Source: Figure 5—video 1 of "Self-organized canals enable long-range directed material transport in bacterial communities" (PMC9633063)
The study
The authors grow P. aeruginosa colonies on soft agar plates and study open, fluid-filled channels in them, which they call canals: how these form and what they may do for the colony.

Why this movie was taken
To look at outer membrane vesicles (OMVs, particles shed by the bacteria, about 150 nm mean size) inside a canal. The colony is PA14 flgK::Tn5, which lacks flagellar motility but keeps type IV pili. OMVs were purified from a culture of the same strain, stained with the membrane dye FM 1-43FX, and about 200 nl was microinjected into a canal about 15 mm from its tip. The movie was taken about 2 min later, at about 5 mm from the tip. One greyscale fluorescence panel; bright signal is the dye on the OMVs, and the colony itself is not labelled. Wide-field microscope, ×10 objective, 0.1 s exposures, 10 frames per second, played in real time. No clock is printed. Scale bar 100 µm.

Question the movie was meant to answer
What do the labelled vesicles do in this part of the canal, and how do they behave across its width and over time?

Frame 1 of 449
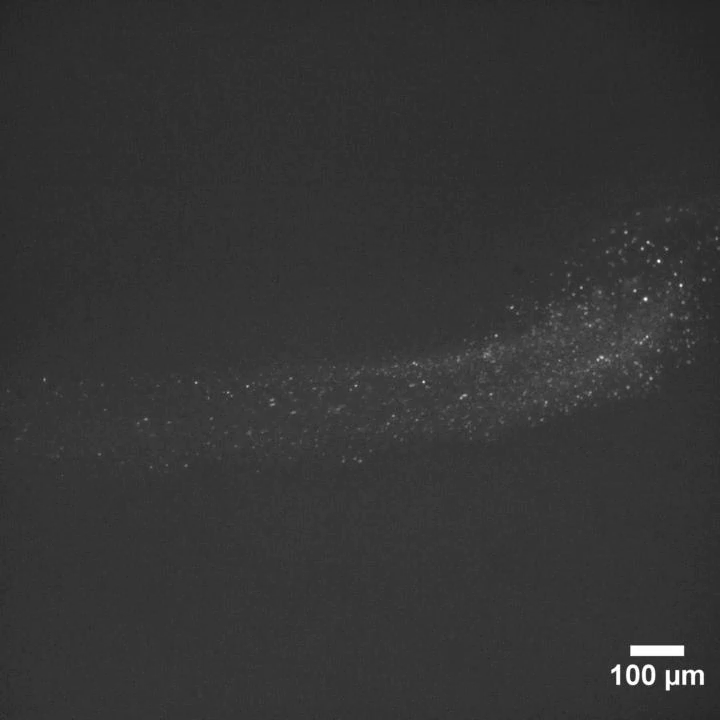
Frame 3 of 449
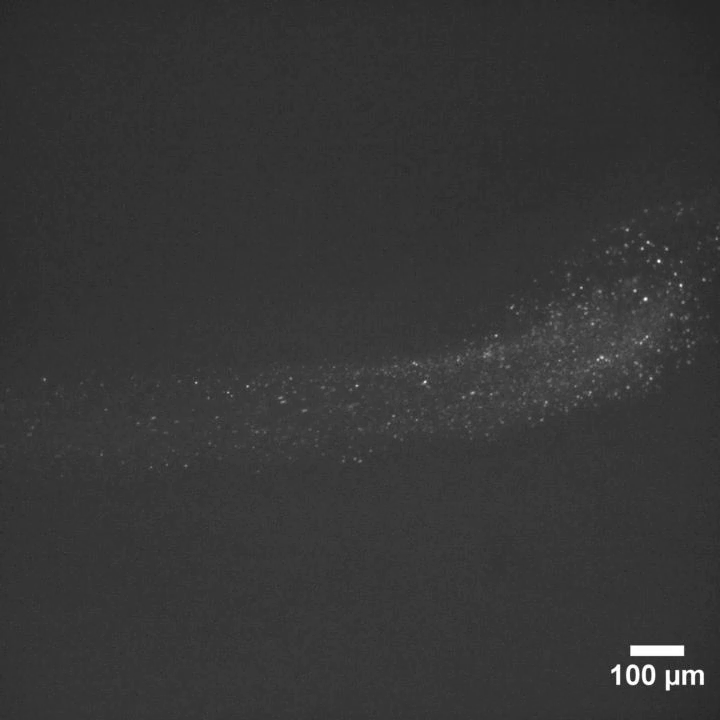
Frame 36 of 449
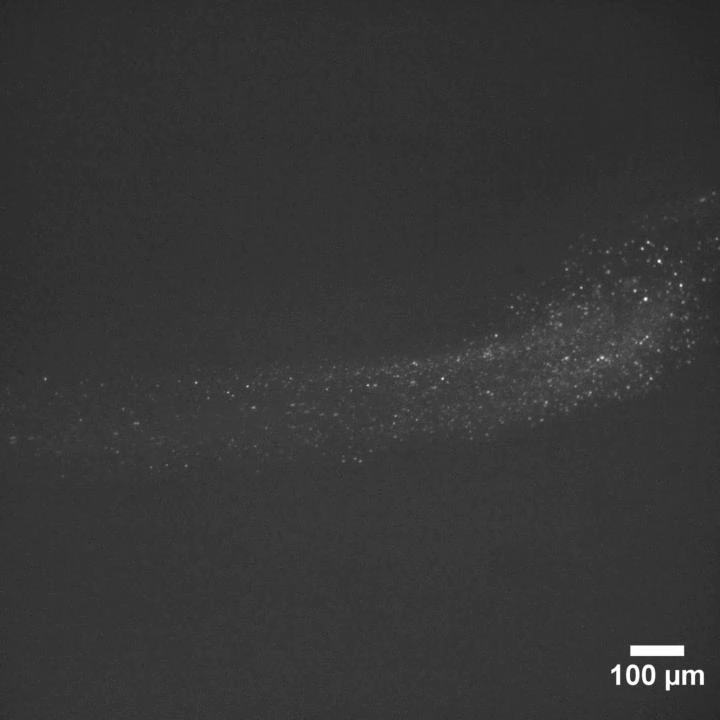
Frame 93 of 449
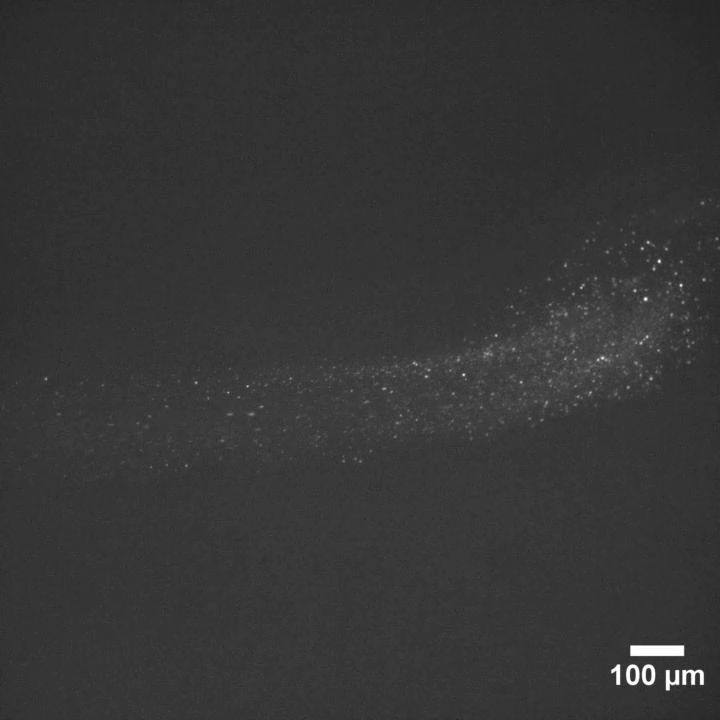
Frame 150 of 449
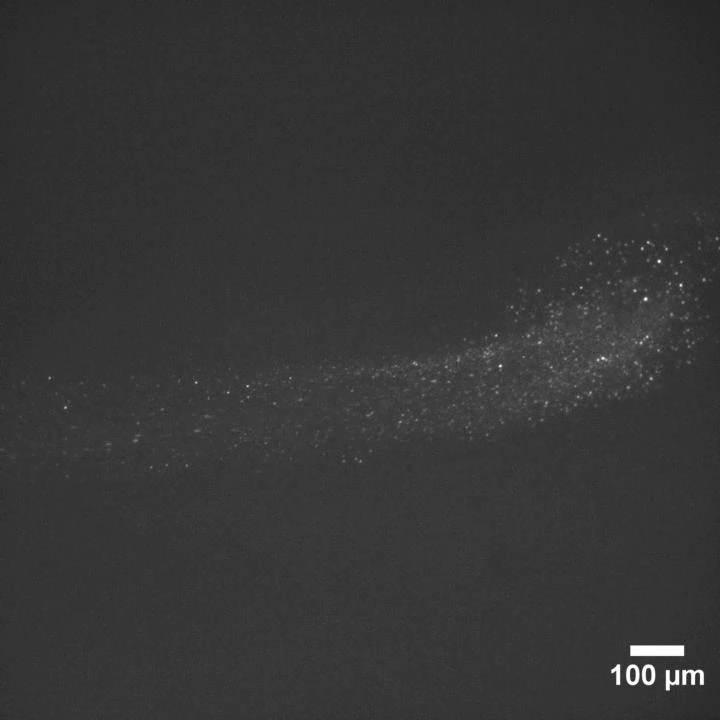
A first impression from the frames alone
A colony without flagellar motility carries vesicles at roughly 150-250 µm/s through an open canal, with no visible fading. Seen: mid-canal OMVs share one direction and are replaced from upstream throughout; tracked examples move at about 160-240 µm/s near the start, at frames 186-219 and at frames 378-411. Established: 150 nm vesicles cannot diffuse this far or drift in a common direction, and these cells cannot swim by flagella. Inference: the canal acts as a centimetre-scale conduit that could send vesicle cargo (enzymes, toxins, signals) toward the colony tip far faster than diffusion. Surfactant-gradient flow is a plausible drive, but this movie does not test it, and absolute speeds rest on the stated frame rate.

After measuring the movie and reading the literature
Vesicles carried along a bacterial canal near 200 µm/s
In one filmed channel of a bacterial colony without flagellar swimming, injected membrane vesicles were swept one way at roughly 100-250 micrometres per second for the 15 seconds filmed, which is the result the source paper made this movie to show.

In the one canal filmed, vesicles are swept one way and fast. This is the result the source paper made the movie to show, so it is sound but not new.

First, what could not be shown. None of the uninjected canals I could measure reaches about 200 µm/s. All three flow one way (11 of 11 lines placed in the canal), but their main speeds are 8-52 µm/s, with an upper range of 142 at most. These are dense cells in phase contrast, at other places and one at the tip, so they are not a like-for-like test. They confirm direction without confirming speed.

The file's clock needs setting right: each image is shown three times, so 449 frames are 150 images over 15 s. In the straight stretch 282 of 282 moving tracks go downstream, with a median of 150 µm/s and a 95th percentile of 256. The reader's 150-250 describes the faster half. Speed is highest mid-canal and about 100 µm/s in the outermost tracked strips. Core speed stays at 171-211 µm/s in six of six time blocks, and stage drift is at most a quarter pixel.

'No visible fading' holds for speed and for the brightness of moving spots, but not fully for supply: moving spots upstream fall by about a quarter, upstream signal falls by about a fifth, and the bend gains 6-12%. Many spots, mostly in the bend, never move.

The best explanation is passive transport by fluid. Whether all of the speed is the colony's own is less certain. By my estimate the 200 nl injected is several times the canal's volume, and 15 s of steady flow cannot rule out slow decay over minutes. The strongest evidence against an injection effect is the paper's own tracking of native cells without injection, at peaks near 200 µm/s, which I could view but not repeat. The drive is not tested in this movie; the paper's rhamnolipid mutant, its rescue and Video 2, where canal activity falls to the level beside it, support surface tension. Delivery of cargo is likewise not seen here.

The paper states this transport and speed, cites this movie, draws the tracks in Figure 5C and discusses cargo. The nearest other paper opened found slower bead transport driven by swimmers and foresaw vesicle transport. What remains unreported is a faint build-up at the bend in a single canal, with weak evidence.

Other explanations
1) Injection adds to or causes the speed (~12% as main cause, ~30% as a contributor). FOR: 200 nl is ~8-16 times the volume of a 15 mm canal ~170 µm wide, 5-10 µm deep (my estimate); red haze lies round the injection site in Fig 5A; the three uninjected movies I measured are several times slower. AGAINST: core speed flat over 15 s, 2 min after injection, though 15 s cannot exclude decay over minutes; paper's native tracers equally fast. The slower movies differ in place, age and tracer: dense cells in phase contrast weigh slow layers, and one is at the tip where flow stops. 
2) Diffusion or self-movement: excluded by direction and profile. 
3) Stage drift or playback artefact: excluded. 
4) Pilus or flagellar motion: speed and strain exclude it; one-way flow also in the strain lacking both. 
5) Brightest dots are aggregates or dyed cells: ~30%. Sizer tail runs to ~600 nm and bacterial pellet was used to absorb dye. Flow reading unaffected; 'vesicle' identity of the brightest dots is.

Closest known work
PMC9633063 (source, opened): same movie, claim and speed, plus most of the reader's proposed tests. Nothing of the main claim is left as new. 
PMC6470179 (opened): 0.1 µm beads in flows at ~30 µm/s round flagellated colonies, predicts vesicles would go 1 cm in ~5 min; driven by swimming, no vesicles. 
PMC6881698 (opened): gold nanorods in swarm fluid, ~16 µm/s mean; flagella-driven, wandering. 
PMC4613199 (opened): beads on Bacillus subtilis swarm, 6.7 µm/s, Marangoni discussed. 
PMC10327653 (not opened; opening seen in search): surfactant flow in P. aeruginosa swarms.

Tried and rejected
Phase-contrast movies: plain correlation locked at zero; antisymmetric correlation gave the sign but stuck at 1 px, with one off-canal site also positive; excluding small shifts gave peaks mostly opposite in direction, including all in Fig 1 video 1 at every lag, which I judge to be filter side lobes because kymographs show streaks in the forward direction and a spectrum validated on simulated motion agrees. Shift-and-stack speeds were stuck at the 1 px limit. Speeds in a check assume 30 images/s for Fig 1 video 1 and App1-fig1 video 2, and 10/s for App1-fig1 video 1. Narrow-strip correlation across the canal was unreliable at the edges. An apparent halving of upstream haze shrank with local background.

